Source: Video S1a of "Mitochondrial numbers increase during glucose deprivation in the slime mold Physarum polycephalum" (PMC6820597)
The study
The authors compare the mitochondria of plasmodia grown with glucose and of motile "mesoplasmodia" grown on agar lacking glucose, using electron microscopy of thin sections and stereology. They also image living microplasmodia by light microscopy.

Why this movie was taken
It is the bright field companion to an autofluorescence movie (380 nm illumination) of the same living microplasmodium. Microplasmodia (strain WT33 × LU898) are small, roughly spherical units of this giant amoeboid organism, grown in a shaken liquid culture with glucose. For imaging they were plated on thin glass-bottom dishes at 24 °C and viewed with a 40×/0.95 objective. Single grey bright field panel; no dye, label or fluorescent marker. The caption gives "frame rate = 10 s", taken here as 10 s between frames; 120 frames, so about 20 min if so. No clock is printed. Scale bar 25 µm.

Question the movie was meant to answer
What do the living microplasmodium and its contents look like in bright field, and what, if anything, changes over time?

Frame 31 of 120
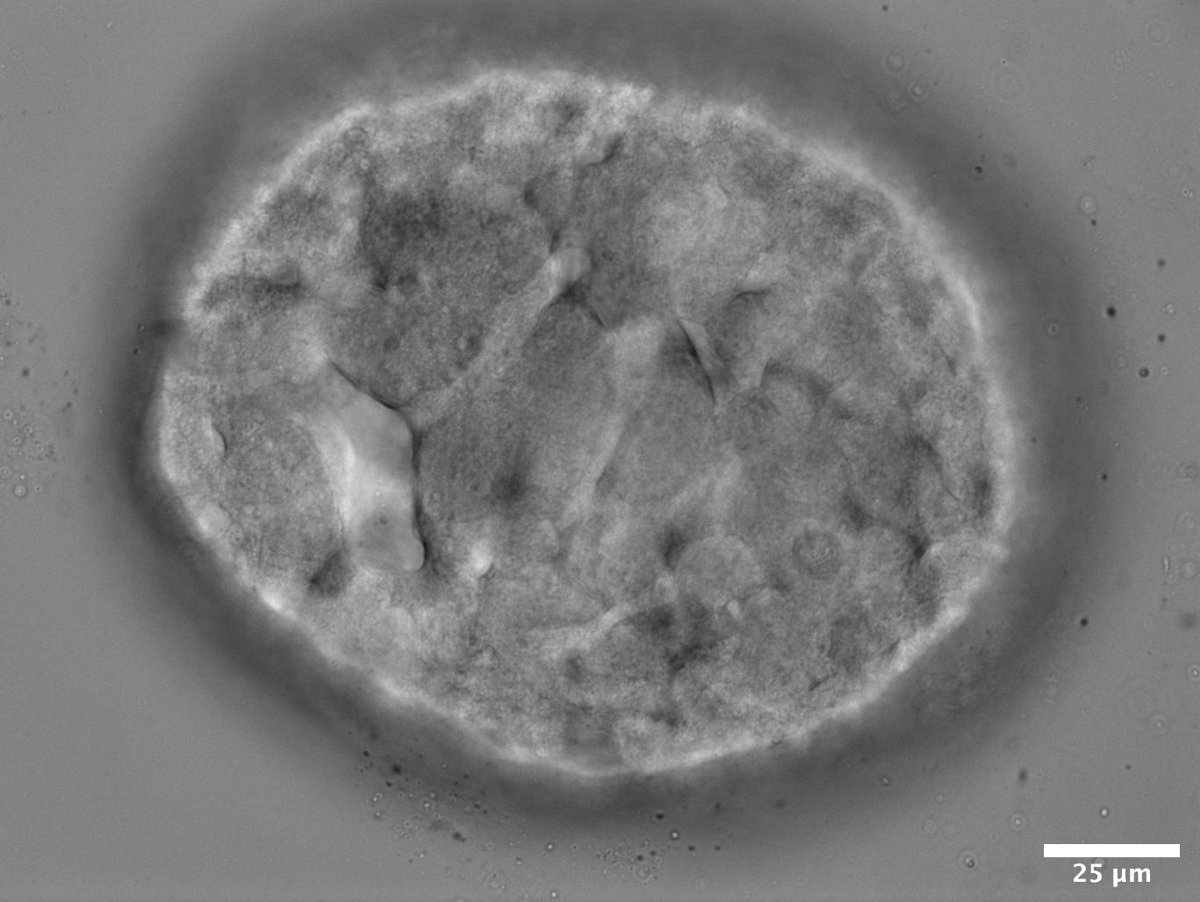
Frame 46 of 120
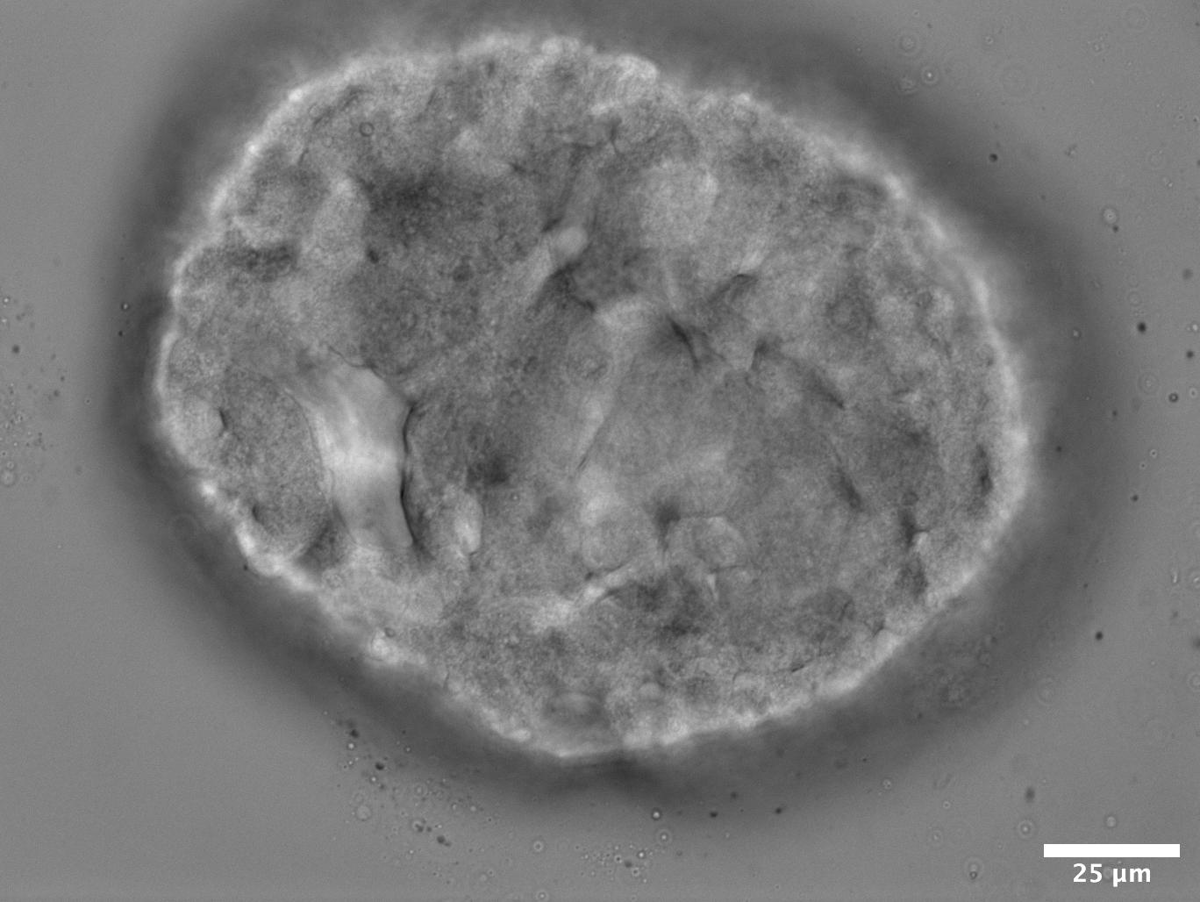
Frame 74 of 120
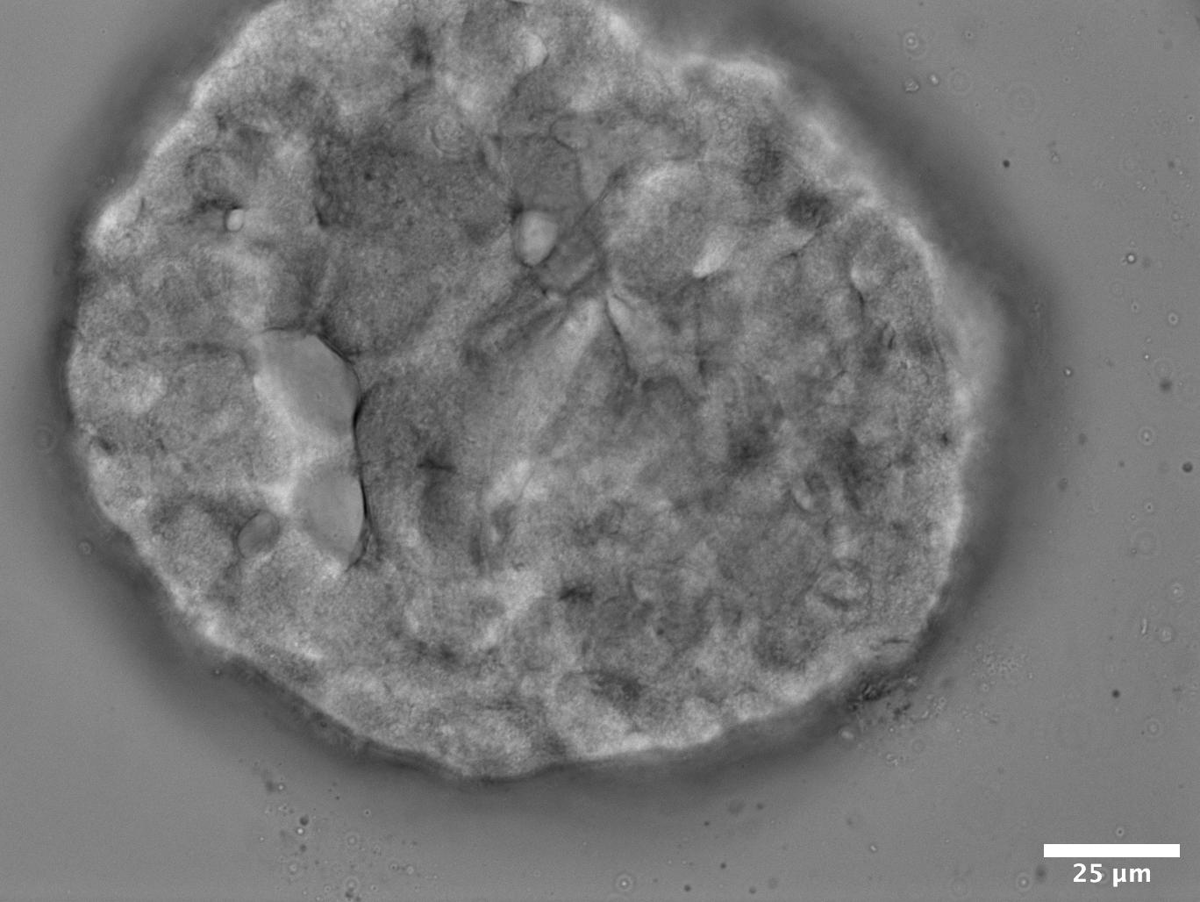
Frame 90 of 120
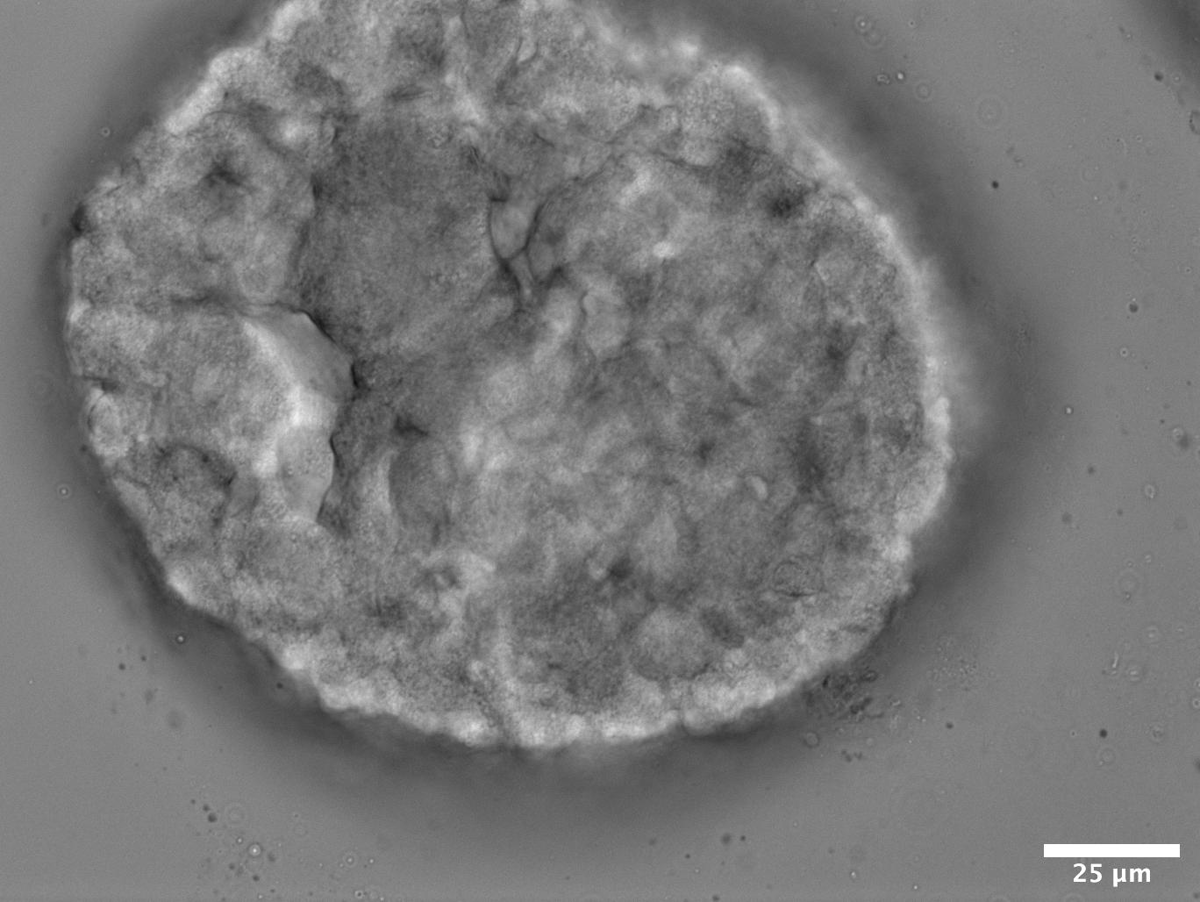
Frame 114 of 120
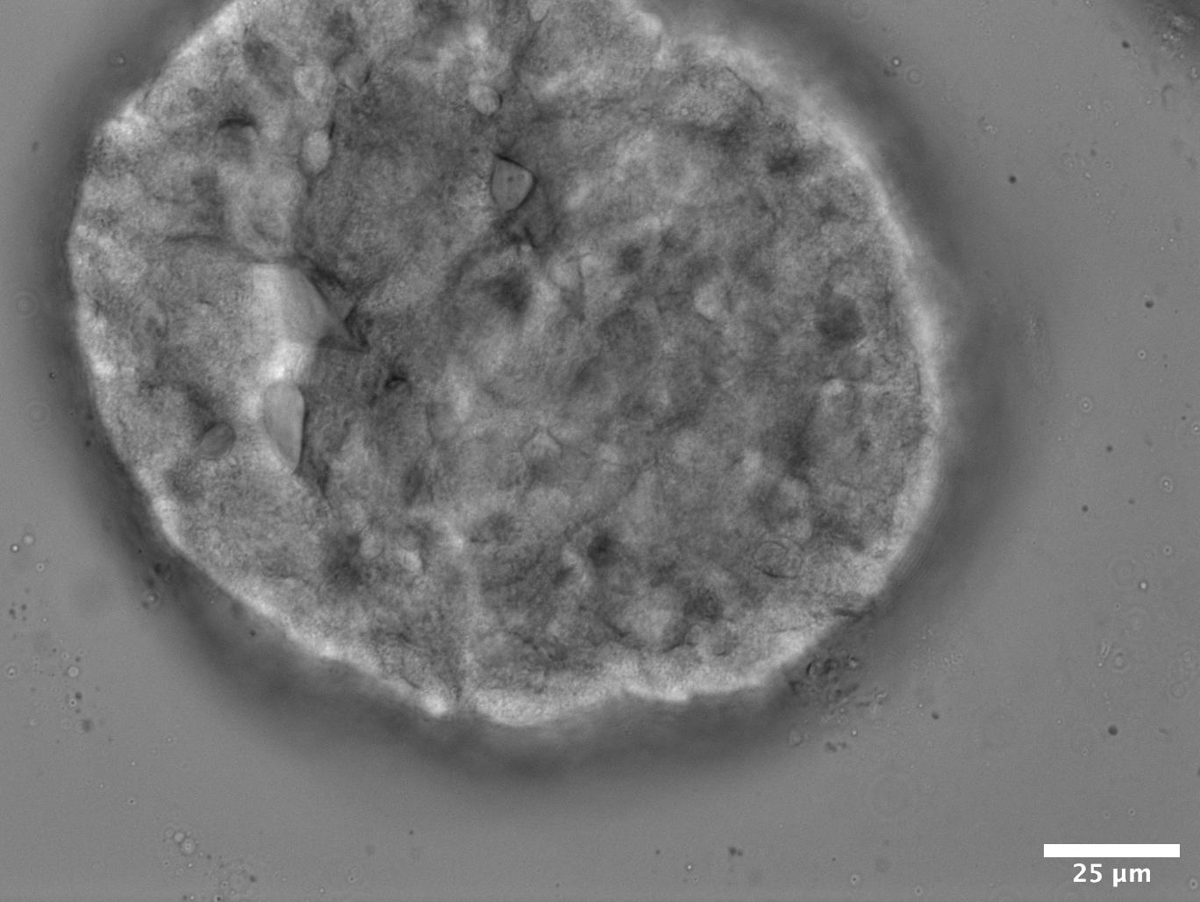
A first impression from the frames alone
Small bright bead at a cleft tip appears at each widest phase and fades at narrow phases. Seen: a round bright bead, roughly 3-4 µm by eye, is distinct at the inner end of the cleft in frames 52, 62, 72, 74 and 82. It is weak or absent in frames 55, 58, 65, 69 and 79. The bright frames lie near the breathing peaks. Inference: the blind end of a surface infolding may open and fill when the cortex relaxes and be squeezed shut on contraction. A small vacuole filling and emptying, or flattening that brings a fixed body into focus, would look similar. The notes do not describe this structure.

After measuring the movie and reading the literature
Bright spot reappears with each slime mold swelling
In one small slime mold, a bright 3 µm spot at the inner end of a dark cleft showed up at each of four consecutive body spreadings and faded in between, but the movie cannot tell whether a tiny pocket opens and closes or a lasting droplet merely moves in and out of focus.

What cannot be tested comes first: there is no depth stack and no dye, so neither the position of this spot in depth nor any link to the outside is known.

A Physarum microplasmodium contracts and relaxes every one to two minutes. Here the rhythm becomes strong after frame 48: width swings between about 160 and 180 µm every 10.5 frames, about 105 s if frames are 10 s apart. A dark cleft runs in from the left flank, and a bright bead sits at its inner end.

The bead's coming and going is real. It appears at 4 of 4 wide phases from frame 48 to 87 and is lost or reduced to a sliver or faint oval between them. Its contrast follows width (Spearman 0.855, best with the bead one frame late), and none of 400 random patches carried along with it did as well. It is one bead in one cell. Smaller beads later on are visible by eye but do not beat their null.

Why does it fade? Stage drift is unlikely: debris in the medium keeps its sharpness through the cycle. Two causes remain, and they are close to even. A lasting low-index droplet could be carried a few micrometres in depth, tilted, or overlapped by the cleft as the flank contracts. A simulated 3.2 µm droplet passes from bright through invisible to dark over about 4 µm, and its bright core shrinks on the way. The measured contrast also turns negative in three of four troughs, and in the first cycle the rim stays 3.3-4.1 µm wide while the inside greys. I put this at about 0.5.

Alternatively, a pocket opens and is squeezed, about 0.4. The fitted short axis follows width in 21 usable frames (rho 0.82), and the core narrows or widens at largely kept brightness in 3 of 8 flanks. But length falls too in two of these, brightness itself follows width, and five fits failed. At 59 and 64 the outline narrows horizontally while its height is kept, which favours squeezing.

So the first reader's observation stands. The idea of an infolding that fills and empties is possible but undecided, and a closed vacuole would look the same. Autofluorescence does not help: the spot is dark either way.

The source paper does not describe the structure in what was read and its one figure of this experiment is a still pair. Infoldings and the rhythm are already known in Physarum droplets (PMC4057197). What is left is one example of a small body whose visibility follows that rhythm, which is ordinary mechanics or ordinary optics.

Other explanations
1. A lumen really opens as the cell spreads and is squeezed towards a slit as it contracts (about 0.4, infold or vacuole together). FOR: fitted minor axis follows width over the 21 usable frames (rho 0.82; axis ratio 0.51). Core width changes while amplitude is largely kept in 3 of 8 opening or closing flanks: 60-62 (2.1 to 2.9 µm, amplitude 61 to 64), 62-64 (2.9 to 1.7, amplitude 64 to 67), 84-85 (2.4 to 1.2, amplitude 51 to 46). AGAINST: length also falls in two of these (3.4 to 2.3; 3.8 to 3.0), amplitude itself follows width (rho 0.50), the first closing greys inside a kept rim, other flanks are unclear or unfitted, and defocus of an oval also changes its axis ratio in simulation. With the five failed fits kept in, width against cell width is only rho 0.37, p=0.06. 
2. Infold or closed vacuole: cannot be separated. Clear spaces of micrometre size are present in the paper's sections. 
3. Contractile vacuole with its own cycle: under 0.05; timing is the body's own. 
4. Stage focus or lamp cycle: under 0.05. Debris sharpness is flat with phase (rho 0.09) and background level is steady. Whole-cell sharpness does rise a few percent at wide phases (rho 0.68), so movement within the cell is not excluded. 
5. Chance texture: under 0.02 (0/400).

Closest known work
Nearest: PMC4057197 (opened by keyword). Its Fig. 2 caption describes a Physarum droplet with plasmalemma invaginations filled with extracellular matrix, and the text gives a 1-2 min period. Same: infoldings as a normal structure and the same rhythm. Differs: a model; no single infold or pocket followed through the cycle in the passages read. Left as new: one micrometre-scale body at a cleft tip whose visibility follows 4 of 4 cycles, cause unknown. 
PMC6478327 (opened by keyword): rhythmic oscillation of the periphery is general; cites lateral and standing waves in microplasmodia. No such pocket in the passages read. 
PMC6688797 (opened by keyword): model of moving microplasmodia, cites height oscillations, which would give axial movement. No infold or vacuole in the passages returned. 
PMC13635908 (opened by keyword): cortical actin hugs the invaginated membrane; no cyclic opening in the passage read. 
Older electron microscopy of invaginations in different contraction states is a lead from memory, not reached and not tested.

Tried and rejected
- Fluorescence as a test for a fluid lumen: the spot is dark when the bead is bright (-6.4±1.9, 17 frames) and nearly as dark when absent (-5.4±2.4, 15 frames; rho -0.20), so it does not discriminate. 
- Size as proof of opening: half-maximum areas merge with bright tissue in many frames between 69 and 84; fits fail at 49, 65, 69, 75 and 81; simulated defocus alone also changes apparent size. 
- My first reading put real narrowing at 0.6; after the simulation and rim measurement it was lowered to 0.4. 
- Continuation after frame 87: by eye only. 
- Central bright body as a second example of squeezing: area and axis ratio do not follow width (rho -0.29, 0.14). It shows only that not every bright body fades; it may lie at another depth. 
- Circular shifts re-peak each cycle, so they give no useful p value. 
- The cell touches the top of the frame, so width was used instead of area.

